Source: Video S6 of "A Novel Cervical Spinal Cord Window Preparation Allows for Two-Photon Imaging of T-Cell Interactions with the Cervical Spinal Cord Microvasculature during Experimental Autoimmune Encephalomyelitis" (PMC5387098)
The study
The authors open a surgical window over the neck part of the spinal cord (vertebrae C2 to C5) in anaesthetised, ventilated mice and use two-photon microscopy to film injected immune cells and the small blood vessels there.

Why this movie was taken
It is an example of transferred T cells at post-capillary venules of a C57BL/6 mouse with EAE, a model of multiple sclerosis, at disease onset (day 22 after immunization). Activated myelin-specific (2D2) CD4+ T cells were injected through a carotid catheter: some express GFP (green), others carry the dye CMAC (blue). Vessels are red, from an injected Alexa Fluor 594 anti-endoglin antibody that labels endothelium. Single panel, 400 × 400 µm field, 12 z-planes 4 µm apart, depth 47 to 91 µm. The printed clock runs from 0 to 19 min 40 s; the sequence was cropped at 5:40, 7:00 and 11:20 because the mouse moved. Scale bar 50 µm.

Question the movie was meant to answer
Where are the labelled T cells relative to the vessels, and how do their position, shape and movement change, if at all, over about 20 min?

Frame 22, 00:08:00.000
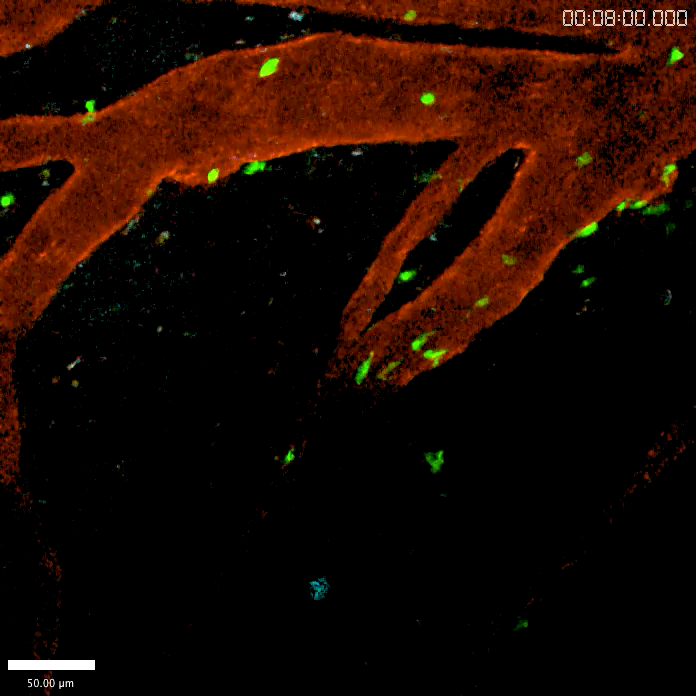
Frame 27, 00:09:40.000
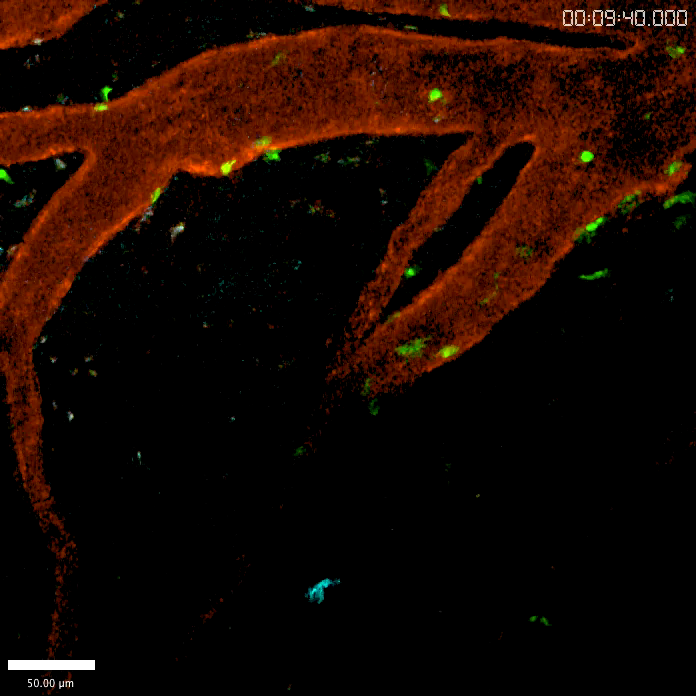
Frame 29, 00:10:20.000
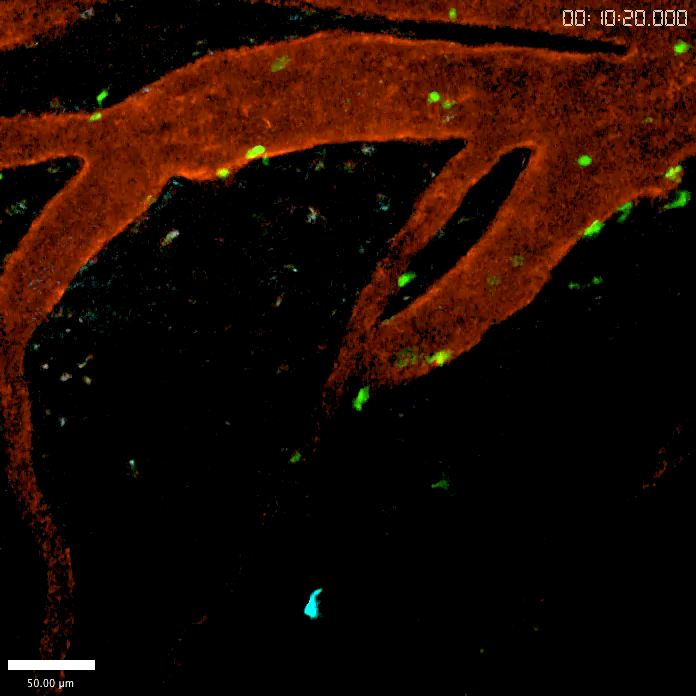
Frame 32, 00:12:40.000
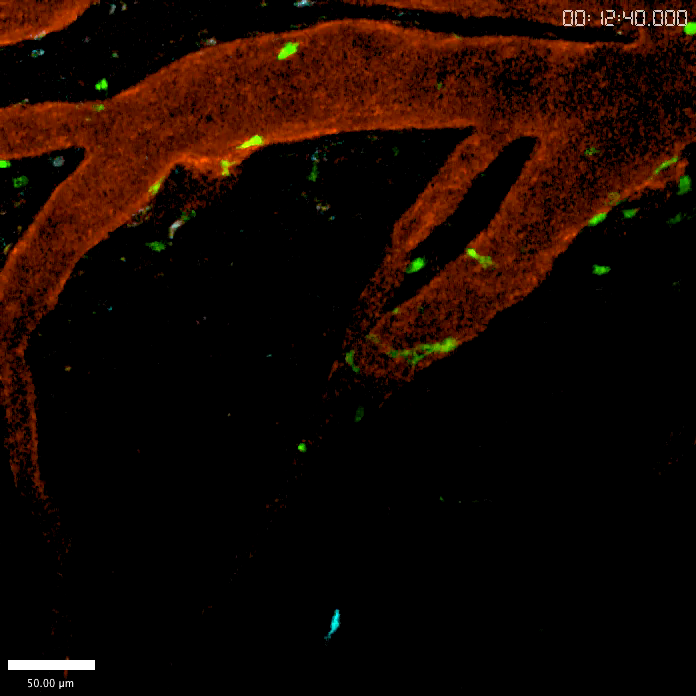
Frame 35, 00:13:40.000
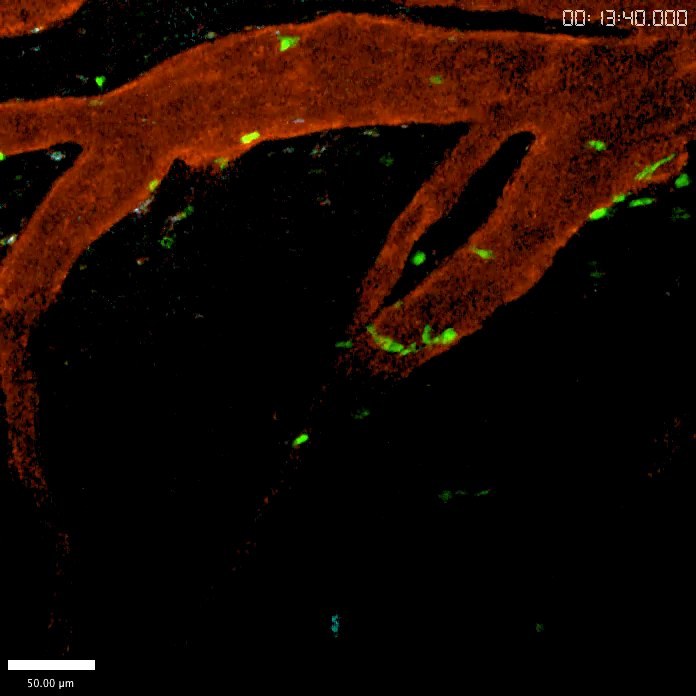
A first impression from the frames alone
A T cell appears to wait about 8-11 min at one edge site before its signal moves outside. Seen: measured against the fork, a compact GFP body stays at nearly the same place just inside the outer endoglin edge from about 8:00-9:40 to 16:00. It rounds, stretches and briefly strings out with neighbours. From 16:40 a process shows outside, and by 19:40 most of the signal is outside while the inner part shrinks. Inference: this is one cell that probed for a long time and then crossed, so the rate-limiting step may be permission to cross (junction opening, chemokine or antigen signal) rather than reaching the site. Identity through the crowded 12:40-14:20 strand is not certain.

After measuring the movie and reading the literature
T-cell signal lingers at wall, then appears outside
At one spot on the edge of one small spinal-cord vein, T-cell signal stays put for about 12 minutes before a growing part of it appears outside the vessel, but other cells touch the spot from both sides, so we cannot say that a single cell waited and then crossed.

The movie cannot say whether one cell waited and then crossed: that needs raw z-planes, which are not available, and the brightness test that might have separated one cell from two had too little power (reference cells vary 34-56%).

What is seen is one event at one site. After correcting for movement of the mouse, a point on the outer margin of the lower venule branch carries T-cell GFP in 28 of 28 real frames from 3:00 to 19:40, about five minutes earlier than the reader began. It is as still as three other sites that are also occupied in all 28 frames (position SD 1.8-2.1 um versus 1.4-2.8), so long occupancy is common in this field and does not mark the site as special.

GFP beyond the edge is faint at 15:20, absent at 16:00 and 17:40, and clear only in the last four real frames: 18%, 32%, 68% and 60% with a straight fitted edge. A second measure, using the local red mask, gives only 9%, 21%, 16% and 1%; I think red signal in the lobe makes it under-read, but the size of the exit is therefore uncertain. The lobe starts as a small process touching the inner body and the edge is stable, so ordinary partial diapedesis is the likeliest reading, at about 60%.

Several things go against a single waiting cell. A GFP body outside the rim travels about 17 um between 3:20 and 6:20, touches the inner body, and is gone from the outside at 7:40. Neighbours merge with the site at 12:40-13:40 and link at 17:00. At 19:40 the inner part is bright again. In Video S7 an inside-outside pair ends with the inner body moving off and an outer piece staying. Dwell followed by exit was found in 0 of 4 other movies; S2, the same vessel segment, has only transient GFP at this site.

That permission to cross is rate-limiting is untested: nothing about junctions, chemokines or antigen was imaged. The delay itself is in the source paper, which gives 10-30 min from arrest to diapedesis and 3 crossings among 29 cells in this movie. Figure 7 marks another cell; its last panel shows this lobe unmarked. Figures 5, 6 and 8 show other mice. In vitro, antigen on brain endothelium holds CD8 T cells without letting them cross, a caution against the antigen version.

What is left is one unmarked, incompletely resolved example of a known event. Registered xz sections of the raw stack at this rim would decide it.

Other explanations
(1) Different cells occupy the site in turn and one that came later exits (this is the part of the 60% above in which the whole-dwell identity fails, about 20%). For: merging with neighbours at 12:40-13:40 and a link at 17:00, sharp shape change 13:40-14:20. Against: a compact core remains near the same point through those frames. (2) The lobe is a separate perivascular T cell, perhaps the one that reached the site outside at 6:20 and was hidden by the rim in projection (about 35%). For: its arrival and disappearance are seen; S7 shows that a pair of bodies can mimic a crossing; total GFP at 19:40 is high; in S6 a rim site holds GFP that looks largely outside the edge throughout, so outer-face bodies that stay are present. Against: no GFP is seen beyond the edge at the site from about 7:40 to 15:00, and the lobe grows in contact with the inner body. (3) Focus, motion or rendering only (about 5%). For: frames 37 and 40 are dim and the outside part flickers. Against: stable edge, and the lobe is seen in frames 48, 50, 52 and 53.

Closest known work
Nearest: PMC5387098 (source; passages and Figures 5-8 opened): same movie, diapedesis 10-30 min after arrest, 3 of 29 cells crossing. What is left as new is only one unmarked event with an approximate time course. PMC3560242 (opened, passages; same laboratory): CD4 T cells arrest, crawl to rare permissive sites and cross, with 'stationary' and 'partial diapedesis' classes; in vitro. PMC8121105 (opened, passages): crawling distance before diapedesis and diapedesis duration by route; in vitro. PMC10229608 (opened, passages): antigen on brain endothelium increases CD8 T-cell probing without diapedesis; a different T-cell type, and it speaks against taking a long wait as antigen permission. PMC9715433 (opened, passages): T cells cross lymph-node venule endothelium in 1.5 +/- 0.9 min and use hot spots; a different tissue. PMC5116921 (opened, passages; review): T cells scan the outer vessel surface after extravasation in EAE, which makes rival 2 ordinary. PMC10151683 (opened, passages): T-cell arrest in EAE spinal meninges; no dwell before exit found. PMC8437435 and PMC10503216 (search summaries only): neutrophil exit hot spots.

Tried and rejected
One cell versus two by brightness: total, area and reference-normalised total before versus after the 6:20 contact, p = 0.41, 0.33, 0.66; references vary 34-56%, so the test is uninformative. Special gate site: S2 has only transient GFP there, and three other sites in S6 are also occupied in 28/28 frames with similar position SD, so long occupancy is not special. Of those three, one rim body stays at the edge with no progressive exit, one lies over the vessel and cannot be judged in projection, and one sits in the gap between the branches; they do not support a rule linking dwell to exit. Local red-mask measure of exit gave lower values than the straight edge (0.01-0.21 versus 0.18-0.68). Drift as the whole cause: edge stable. First registration script failed.

